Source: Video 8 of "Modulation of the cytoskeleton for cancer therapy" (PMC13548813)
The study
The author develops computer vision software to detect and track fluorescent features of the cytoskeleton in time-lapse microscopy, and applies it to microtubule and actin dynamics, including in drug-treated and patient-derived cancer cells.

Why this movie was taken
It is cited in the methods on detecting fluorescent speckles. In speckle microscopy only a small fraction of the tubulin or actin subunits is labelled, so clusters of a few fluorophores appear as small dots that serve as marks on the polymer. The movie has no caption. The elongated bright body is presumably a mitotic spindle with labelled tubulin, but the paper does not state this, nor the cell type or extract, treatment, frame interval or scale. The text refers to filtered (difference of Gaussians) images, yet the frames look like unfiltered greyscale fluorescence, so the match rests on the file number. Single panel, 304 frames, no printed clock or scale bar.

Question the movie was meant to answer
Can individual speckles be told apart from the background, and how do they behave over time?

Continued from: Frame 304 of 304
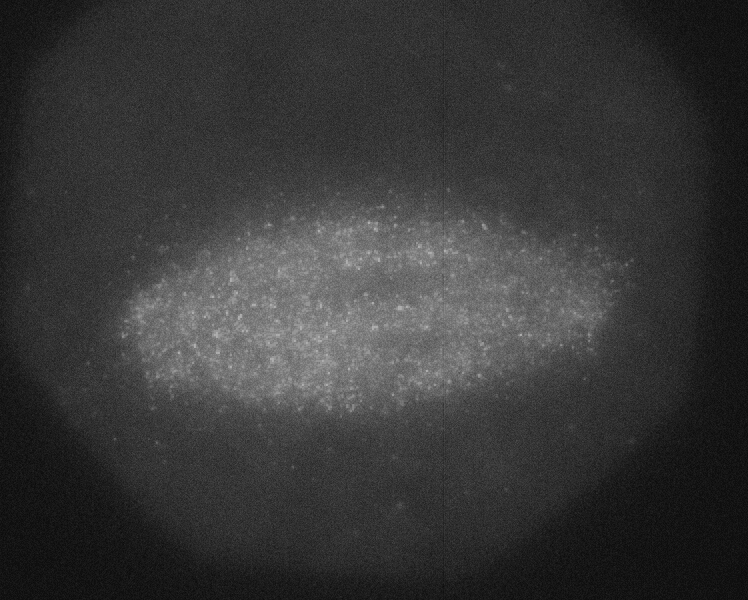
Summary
The presumed spindle is a bipolar array of overlapping microtubules whose sparse tubulin speckles stream toward both poles from start to end. Each half's speckles move poleward by about 1% of the spindle's length every ten frames. In roughly the middle quarter two populations pass through each other in opposite directions, and movement slows toward the tips. This is antiparallel poleward flux; in extract spindles the motor kinesin-5 promotes it (PMC10284841), but no motor is seen here. Times are frame numbers, since the interval is unknown.

From frame 1 to about 107 the spindle lengthened by roughly 15% and, after frame 39, widened by about 5%. From about 145 it held nearly constant length, shortening slightly at the end. Flux did not change with this: the poles receded at about two-thirds of the flux speed at first, 40% by 69-107, and hardly at all after 145. Its axis swung one way until about 202 and back by 304, and the array drifted sideways.

Fine speckles were replaced throughout, consistent with turnover, though bleaching and defocus also remove them. The dim middle, probably chromosome-rich, brightened overall and resolved into speckle-poor patches and axial rows late on. The halves never separated, so anaphase was not evident. The flattened plateaus at 271, 286 and 301 are lost image detail.

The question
Yes. Speckles can be told from background because they persist and move coherently: about two-thirds of detected dots in the spindle region have a partner close by in the next frame, against under a tenth when frame order is scrambled, and hundreds last 15 frames or more. They are hidden only briefly, in noisy early frames and in the plateaus.

They are born across the array, slide toward a pole and fade, with the pattern's similarity halving about every seven frames, partly through noise and spread in speed. A few bright clusters stay nearly still, such as those near the midzone (98-111, 145-154), where opposed streams mix. The compact cluster at 273-283 creeps with the flux. The paper's Video 9 is a filtered version of this spindle and shows the same opposed motion.

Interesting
First, sliding stays constant while elongation stops. Something near the poles must increasingly offset it: minus-end loss, as in a balance model (PMC12478053), or slowing and clustering of microtubules, as in the slide-and-cluster model (PMC5192431). I am confident in the flux and less so in the cause, since settling flat could add to early lengthening. Three-dimensional imaging would separate growth from tilt, kinesin-5 inhibition would test sliding, and blocking minus-end depolymerisation would test loss.

Second, the two ends, alike at first, become unequal. From about 69 to 207 one end narrows by roughly a third while the other does not; from about 258 it extends a tuft at one corner, which frays by 304. The poles may focus their microtubules unequally. Confidence is moderate, since tilt, rolling or fading of that half could mimic it. Labelling NuMA or dynein with z-stacks would test it.

Third, the axis turns one way by about 14° until frame 202 and returns about 13° by 304. The rotation is clear and simple stage drift cannot explain it, but flow could. Cortical pulling is possible only if this is a cell, which is unknown. Tracer beads would reveal flow; in a cell, dynein inhibition or astral microtubule ablation would test pulling.

